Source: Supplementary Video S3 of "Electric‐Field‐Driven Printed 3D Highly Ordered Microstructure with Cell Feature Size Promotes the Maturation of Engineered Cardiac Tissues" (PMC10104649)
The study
The authors use electric-field-driven jet 3D printing to make ordered polylactic acid (PLA) grids with fibre diameter and spacing close to cell size, seed them with cardiomyocytes derived from human induced pluripotent stem cells, and compare these cultures with cells on flat glass coverslips.

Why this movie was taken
It is part of the test of calcium handling in the scaffold cultures. Cardiomyocytes in a Matrigel-coated PLA scaffold (the cell experiments used fibres about 20 µm wide, spaced 80 µm) were loaded after 8 days in culture with Fluo-4 AM, a calcium dye that is brighter when calcium rises. Single greyscale fluorescence view, no stimulation described, room temperature. The methods give acquisition at 20 Hz; the movie covers about 1.5 min, and the printed clock (taken as min:s) runs from 00:00 to 01:29. Many frames in the file are repeats. No scale bar.

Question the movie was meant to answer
Does calcium fluorescence change spontaneously in the cells on the scaffold, and how does its timing compare between regions?

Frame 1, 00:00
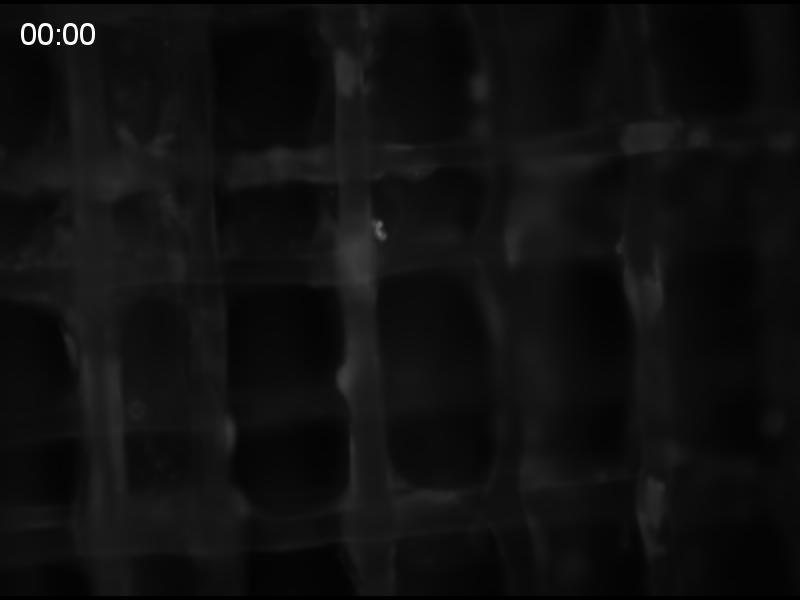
Human iPSC-derived cardiomyocytes line a grid of Matrigel-coated PLA fibres, attached along the struts and at the crossings, where the rounded pore corners suggest that cells or matrix span the angles. In cardiomyocytes generally, an action potential opens L-type calcium channels, and the entering calcium triggers ryanodine receptors to release more from the sarcoplasmic reticulum. Cytosolic calcium rises within tens of milliseconds and engages the myofilaments; SERCA and the sodium-calcium exchanger then clear it. Immature iPSC-derived cells often fire on their own, and gap junctions can pass that excitation between neighbours, so a connected network tends to rise almost together while isolated groups keep their own rhythm. Fluo-4 reports this cytosolic calcium, and with no pacing described, the recording asks whether the cells fire spontaneously and whether separate struts do so in step.

The cells may already be partway through a calcium transient. Fluo-4 outlines the curved pore linings, the branched cells near the upper-left crossing and a cluster on the right-hand strut, rather than only the compact bright patches on the central strut. The whole opening view is dim and slightly soft, which may come from the start of the video file, so its absolute brightness cannot be read as resting calcium. Brightness also depends on dye loading, thickness and focus, so the phase needs a later change to confirm it.

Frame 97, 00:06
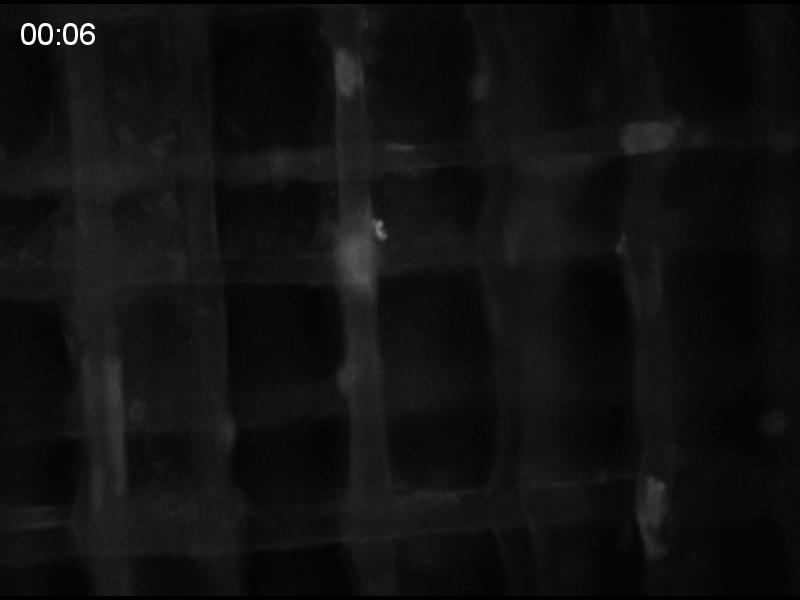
The cardiomyocytes are firing spontaneously, and the visible network rises together. Fluo-4 is already falling from one transient during the 00:00 second and reaches a low by 00:01. It then climbs across the struts and pore corners to a peak at 00:02, falls by 00:03, rises again from 00:04 to a peak almost as high, and declines to its lowest level at 00:06. That makes two complete calcium transients about 2.3 s apart after the tail of an earlier one. Each is probably release from the sarcoplasmic reticulum triggered by an action potential, followed by SERCA and exchanger clearance.

Every active region reaches half of its rise within about a tenth of a second of the others, which fits gap-junction coupling across the crossings. In the first raised view of each beat the upper-left cells are slightly further along than the right-hand cluster, by too little to fix a starting site.

Several compact patches, including those on the right-hand strut and at its upper crossing, change little, by roughly a tenth to a sixth, against a near doubling or more in many active cells. This argues against a lamp change. They may be quiescent or damaged cells holding dye, with light from active neighbours adding the small rise.

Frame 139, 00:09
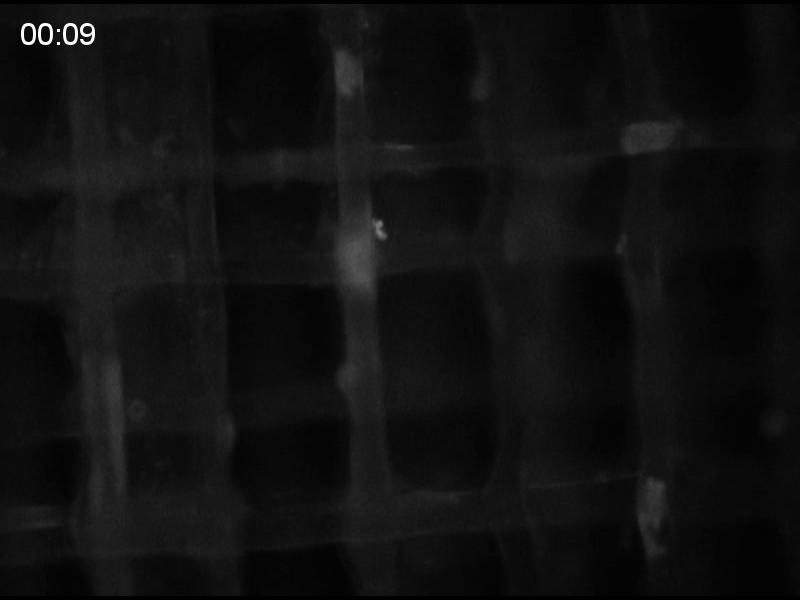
The network fires another spontaneous calcium transient and returns to rest. Fluo-4 is low at 00:06, already high across the struts and pore corners at 00:07, and then fades to nearly the same low level by 00:09. The signal peaks about 0.6 s after onset and has lost 80% of the gain some 0.75 s later, with a slower tail. This fits the two halves of the cycle: sarcoplasmic reticulum release with calcium entry, then slower clearance by SERCA and the sodium-calcium exchanger. Room temperature and immature calcium handling probably lengthen the decay, and Fluo-4's own calcium binding may add to it.

Cells bordering the pores and the cluster on the right-hand strut share the beat with distant struts, reaching half-rise within about 0.1 s of each other, which supports electrical coupling. A colour-coded copy of this recording (video S4) catches the earliest part of the rise, and there the upper-left cells are ahead while the right and lower struts trail. Excitation therefore probably entered this view from the upper left. The streak on the left strut and the compact patches noted earlier change little, so not every dye-loaded structure joins in.

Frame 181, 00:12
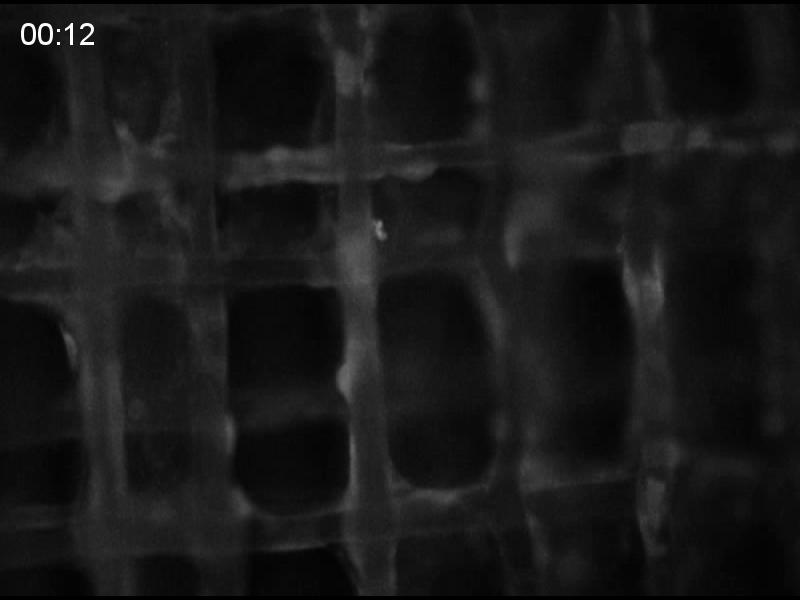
The cardiomyocytes complete one full spontaneous beat and begin the next, so the rhythm now looks fairly regular. Fluo-4 jumps from near baseline at 00:09 to a network-wide high at 00:10, fades over roughly two seconds, then is high again before 00:12 ends. With the earlier onsets near 00:02, 00:04 and 00:07, the intervals are about 2.3, 2.7, 2.9 and 2.7 s, or roughly 22 beats per minute. A rate this steady without described pacing probably reflects pacemaker activity in immature cells, with weak inward-rectifier current, funny current and sarcoplasmic reticulum calcium cycling as candidate drivers. The slow rate suits a cool bath: one study counted 29 beats per minute in a group of iPSC-derived cardiomyocytes at 24 °C, with beating extrapolating to zero near 21 °C [PMC10098744].

The same cells respond in both beats: those curving around the central pores, along the upper strut and on the right-hand strut. This repeatability strengthens the case for coupling. Both rises are already about 80% complete when first seen, with no side clearly ahead, so neither locates the pacemaker. The second rise looks slightly weaker only because it is caught before its peak. The steady compact patches again barely join in.

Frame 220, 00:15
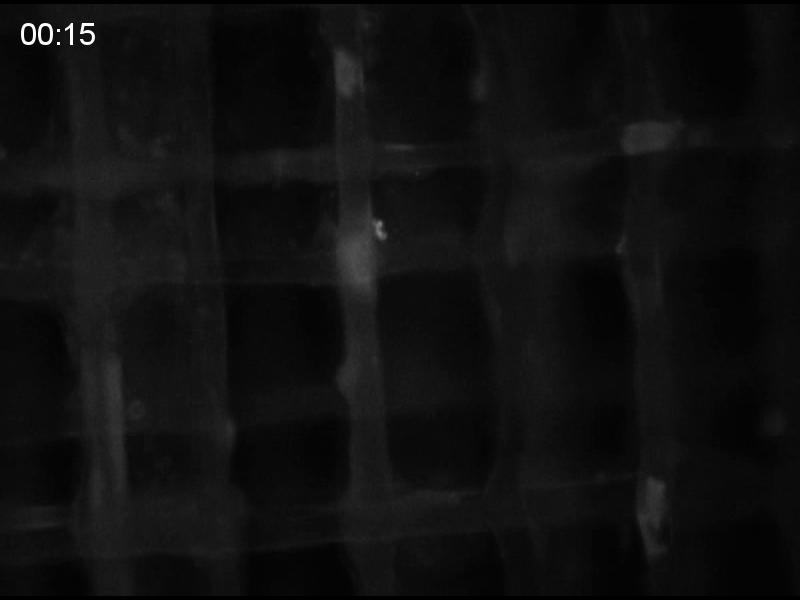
The cardiomyocytes finish the beat that began around 00:12 and relax back to diastole, with no new transient by 00:15. Fluo-4 climbs a little further as the clock reaches 00:13, in every active region, most visibly in the right-hand strut because its gain is largest. The previous view therefore caught the beat before its peak, which supports sampling time as the reason it looked weaker. The signal then loses half its gain in about 0.4 s and 90% in about a second, and drifts down more slowly, as expected if calcium removal, probably mainly by SERCA and the sodium-calcium exchanger, slows as cytosolic calcium falls.

Cells on separate struts reach their maximum in the same fifth of a second and decline together, again consistent with a coupled network. The late gain on the right is shared by the left, so it gives no evidence of a regional delay here.

At rest, the steady patches stand out, including parts of the central strut, confirming that retained brightness does not mean active calcium cycling.

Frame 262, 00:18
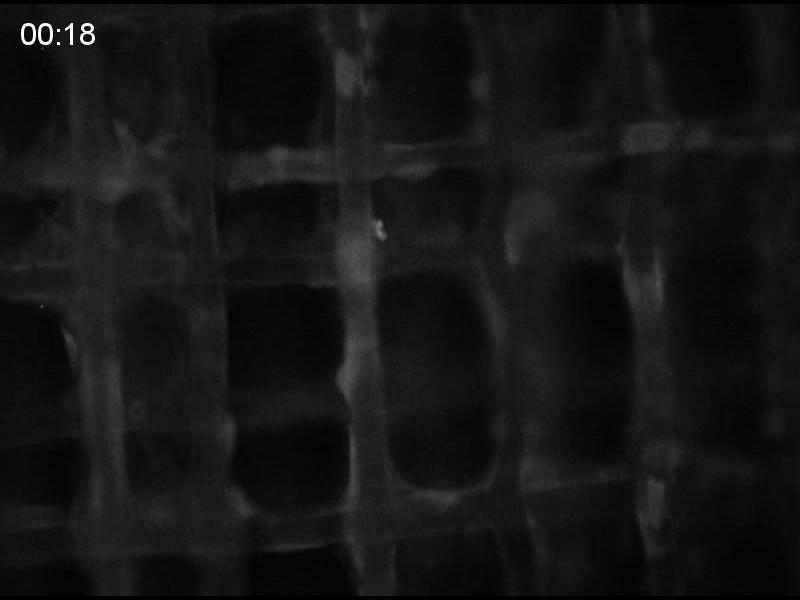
The cardiomyocytes complete another spontaneous beat and start the next by 00:18, keeping to roughly one every 2.7 to 2.9 s. Fluo-4 goes from baseline to a strong, network-wide high within the 00:15 second, loses most of that gain during 00:16, and drains slowly to its low at 00:17. Calcium therefore returns close to the same diastolic level before the next release, with no sign of beats piling up or skipping. The strong peak here argues against progressive weakening; the smaller signal at 00:18 is an early point on the rise, about 60% of the way up.

The curved linings of the pore corners nearly vanish at rest and reappear with each transient, so calcium-cycling cells, not matrix alone, bridge the angles. Such bridges could carry excitation between perpendicular struts. At 00:18 the linings beside the central strut are furthest along, while the right-hand cluster and the lining at the far left are both a little behind. Early release is therefore not simply ordered from left to right in this beat, and differences this small could also reflect local rise speed.

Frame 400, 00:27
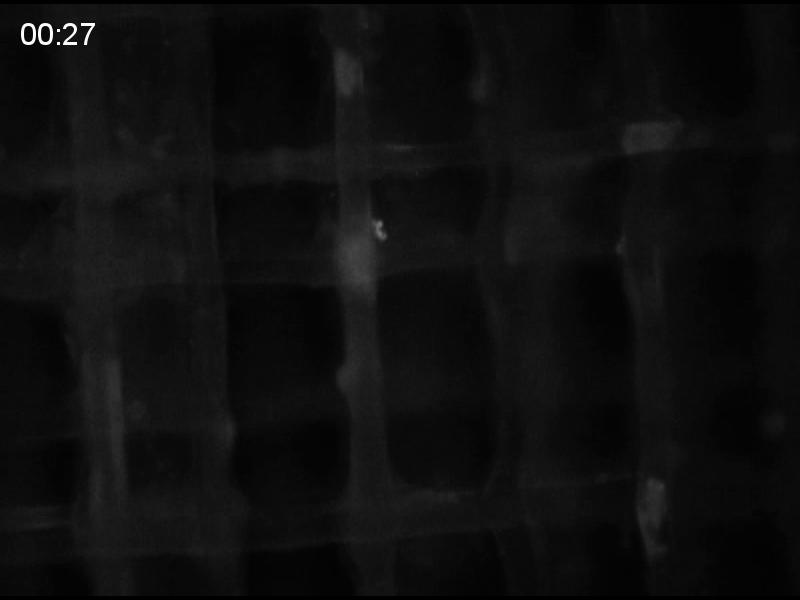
The cardiomyocytes keep beating spontaneously and reach deep diastole at 00:27. After the 00:18 rise, Fluo-4 falls by 00:19, rises to full beats at 00:21 and 00:24, and drains through 00:26 to its lowest level here. The intervals are now about 3.1 s and then more than 3.5 s, so the rhythm is slowing. The beats at 00:21 and 00:24 gain almost the same proportion over rest as earlier ones, which argues against failing calcium release.

The right side now leads. In the earliest raised views at 00:21 and 00:24, cells on the right and lower-right struts and beside the central strut have covered about half of their rise, while the upper-left branched cells have covered only about a quarter to a third. The lag across the view is probably about 0.05 to 0.1 s, and a fifth of a second later the whole network is high. Excitation therefore probably entered from the lower right in these beats and crossed the scaffold towards the upper left, as expected if gap junctions carry it along the struts and bridges. The right-hand cluster does not trail as a late-activated site would.

By 00:27 the bridges have almost vanished, probably because calcium removal has had longer to act, with dye bleaching also lowering the resting signal.

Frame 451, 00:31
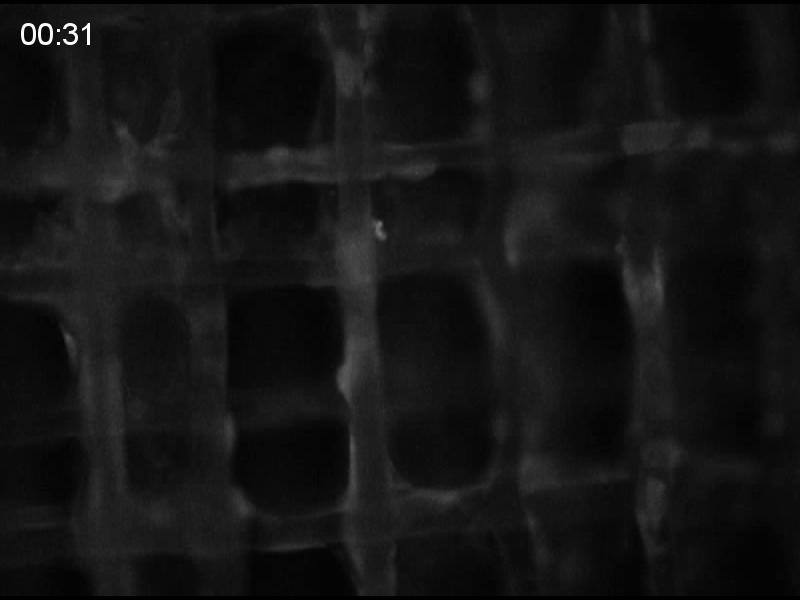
The cardiomyocytes fire a full spontaneous beat after the deep diastole and launch the next by 00:31, so that low was an ordinary resting phase, not the start of a pause. Fluo-4 rises strongly across the struts and pore-corner bridges by 00:28, loses much of the gain by 00:29, and drains to near baseline during 00:30 before returning at 00:31. The interval between these onsets is about 3.4 s, near 18 beats per minute, after about 3.6 s before the 00:28 beat, against about 2.7 s early on. Slower pacemaker depolarisation is one possible cause.

Several central pore linings fade early at 00:29, while the right-hand cluster stays comparatively bright. At 00:31 the view catches the network about 70% of the way up, with the linings beside the central strut furthest along and the right-hand cluster only slightly behind the upper-left cells. The rest of the right side is not late, so this does not indicate excitation arriving there last. A somewhat slower rise and slower calcium clearance in the right-hand cluster would explain both observations.

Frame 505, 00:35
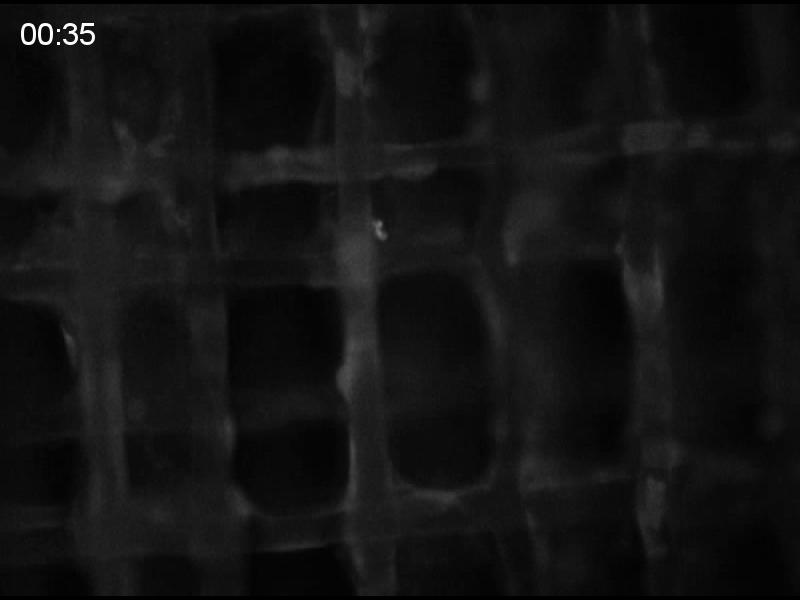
The cardiomyocytes complete the beat that was starting at 00:31, rest, and begin another by 00:35, so the pacemaker is still running but more slowly. Fluo-4 peaks across the network at 00:32, loses much of that gain within the same second, and settles near baseline through 00:33 and 00:34. The onsets are about 3.8 s apart, against about 2.7 s early on. The signal still falls within about a second, so the extra time is mostly a longer diastole, probably slower pacemaker depolarisation. Cooling in the room-temperature bath, illumination stress or calcium buffering by the dye could each contribute.

The right-hand cluster reaches its maximum in the same view as the rest, then keeps more of its gain: just over half remains when many other regions are down to about 45%. This repeats the previous beat's pattern, and the shared peak makes slower local calcium clearance more likely than a late start. The curved cells in the neighbouring upper pore behave in the same way.

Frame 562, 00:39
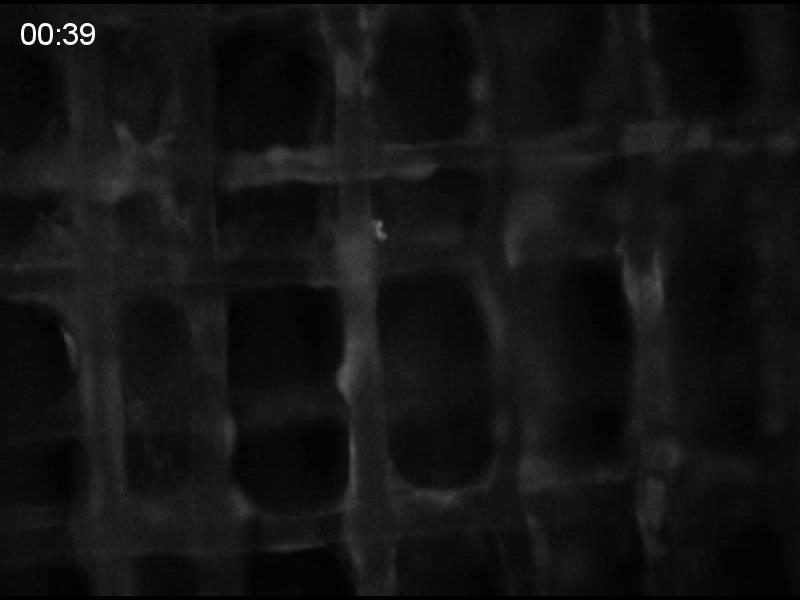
The cardiomyocytes complete another full beat, rest and start the next at 00:39. The onsets are about 4.0 s apart, or 15 beats per minute. Fluo-4 peaks network-wide just after the first view, falls through 00:36 to near baseline at 00:37, and stays almost flat through 00:38. The extra time is therefore quiet diastole, with calcium removal complete well before the next release. Any slow pacemaker depolarisation would be a voltage change that Fluo-4 does not report directly.

The right-hand cluster again fades later: at 00:36 it holds more of its gain than the upper strut and branched upper-left cells. At 00:39, however, it has covered nearly the same share of its rise as those left cells, and the lower-right strut is further along than either. The right side as a whole is level with the left or slightly ahead, so the rise gives no support to a conduction delay toward the right. Slower local calcium clearance remains the simpler reading of the late fade, and the shared single beat argues for coupling rather than independent rhythms.

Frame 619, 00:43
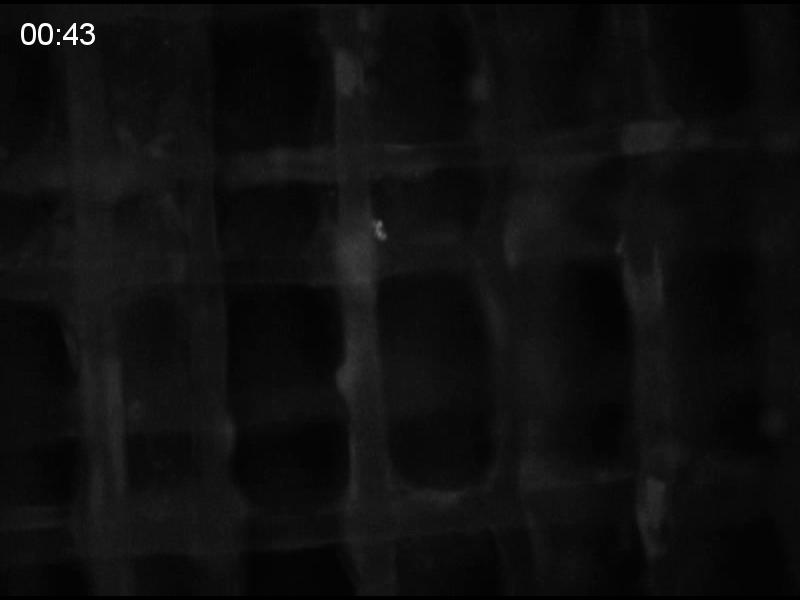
The cardiomyocytes complete the beat that began at 00:39, rest for about two seconds and start the next at 00:43, so the network still cycles roughly every 4 s. Fluo-4 peaks across the struts and pore corners within the 00:39 second, loses much of that gain by 00:40, and is near baseline from 00:41 through 00:42. Calcium clearance is again over well before the next signal, leaving a long diastole while the pacemaker cells probably depolarise slowly.

The view at 00:43 catches the very beginning of the new rise, straight after a fully quiet rest, so it is not the tail of a missed beat. The lower-right strut, the right-hand cluster and the linings of the central pores have gained about a fifth of their eventual peak, while the branched upper-left cells have gained only about a twentieth. Excitation is therefore probably spreading from the right or lower right towards the upper left, the same direction as at 00:21 and 00:24. A region that leads here while fading late also shows that late fading does not mean late activation.

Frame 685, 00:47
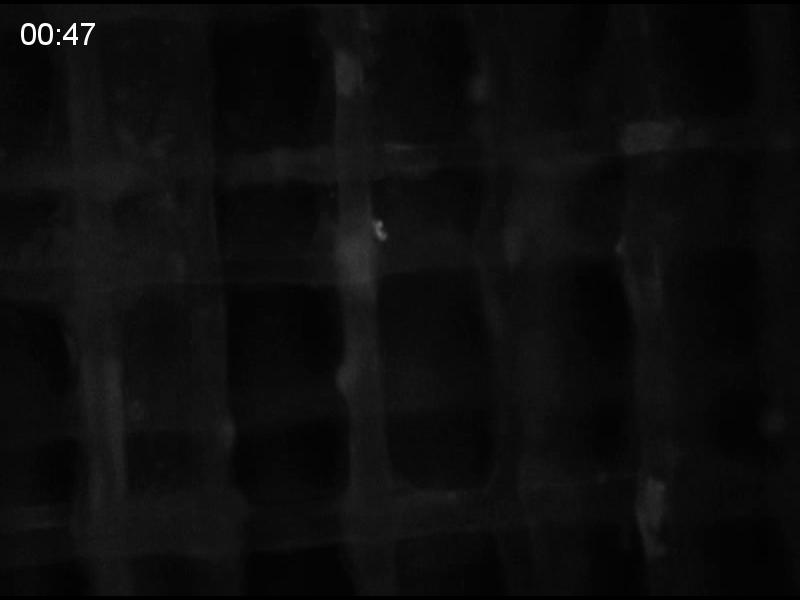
The cardiomyocytes carry the beat that was just beginning to its peak within the 00:43 second, then return to a quiet diastole that lasts through 00:47. Fluo-4 is high across the whole network a fifth of a second after the first right-sided rise, has lost almost half of its gain as the clock reaches 00:44, and is near baseline by 00:45. It then drifts down slightly, with no new release by 00:47. About 4.8 s have passed since the last onset, longer than the previous interval of 4.0 s. The slowing continues, again with the extra time spent at low calcium, probably while pacemaker cells depolarise slowly.

The upper-left branched cells catch up quickly, which fits a conduction lag of well under a fifth of a second between coupled regions. The right-hand cluster started among the early cells and nevertheless stays comparatively bright as other regions fade, which fits slower local calcium clearance rather than late excitation.

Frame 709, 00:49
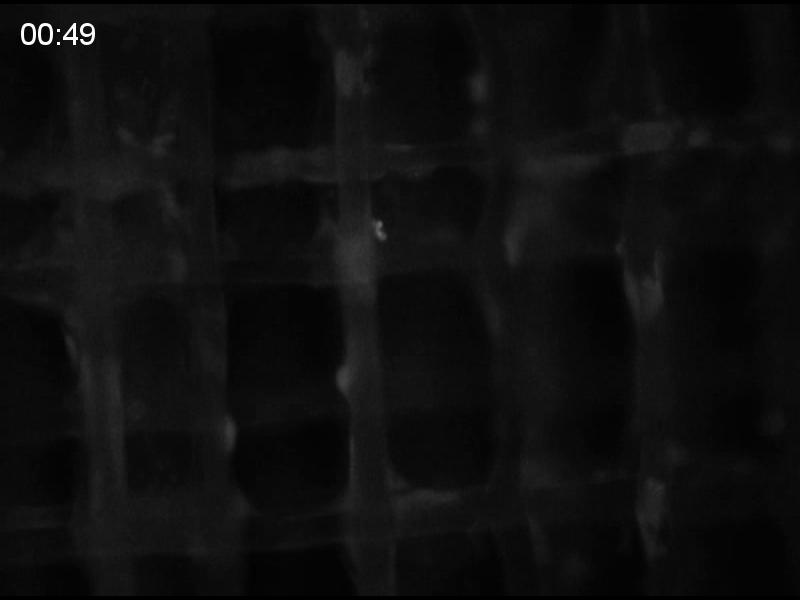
The cardiomyocytes end their long diastole with another network-wide calcium transient, about 4.8 s after the last, so the rhythm has slowed further to roughly 12 beats per minute. Fluo-4 is near baseline at 00:47, is about halfway up on the active struts early in the 00:48 second, and peaks about 0.6 s later. It then fades to a small residue by 00:49. The beat keeps its earlier shape, with a fast release followed by roughly a second of slower removal, probably mainly by SERCA and the sodium-calcium exchanger. Only the rest before it has lengthened.

The left branched cells, central pore-corner bridges and right-hand cluster are all rising in the same view, with no side clearly ahead, so this beat does not repeat the right-sided lead of 00:43. The right-hand cluster climbs a little more slowly, reaches its maximum with the others, and keeps about a quarter of its gain at 00:49 when the upper-left cells keep a sixth. That favours slower local calcium kinetics over a conduction delay. The compact patches again barely change.

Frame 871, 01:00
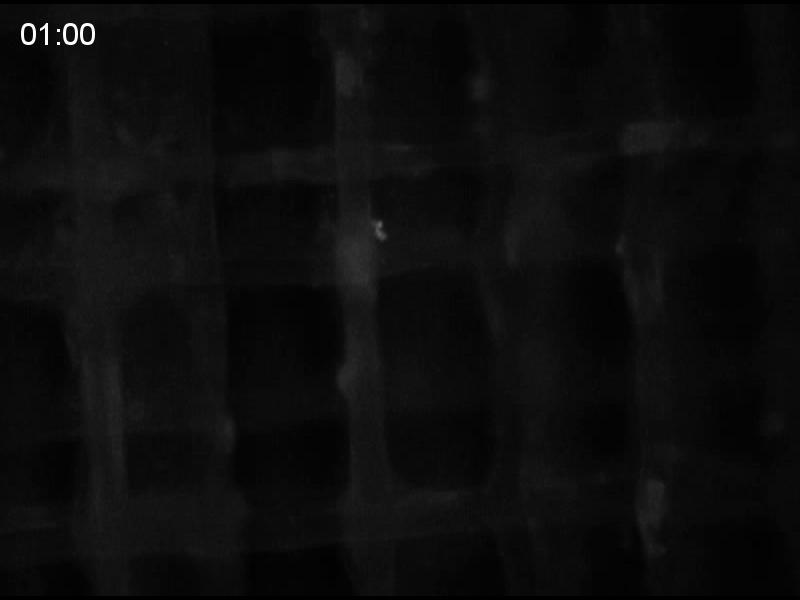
The cardiomyocytes finish clearing the 00:48 transient and then stay in diastole until 01:00, a true pause of about 13 s since that beat began. Fluo-4 in the right-hand cluster and the pore-corner bridges drops sharply between 00:49 and 00:51, then stays almost flat. The right-hand cells therefore also reach baseline within about three seconds of the beat's onset, so any slower calcium clearance there is modest and does not leave them overloaded.

With cycles of 4 to 5 s, two more beats were due, yet none occurs. Five views per second show no rise, and a transient takes well over a second, so beats are not hiding between views. No strut shows a detectable local event either, so the silence looks like missing initiation, probably pacemaker depolarisation that fails to reach threshold. A firing site outside the view whose excitation did not enter it would look the same.

The steady compact patches have lost roughly a third to two-fifths of their starting brightness by now, so part of the low signal everywhere is probably bleaching or dye loss rather than lower calcium.

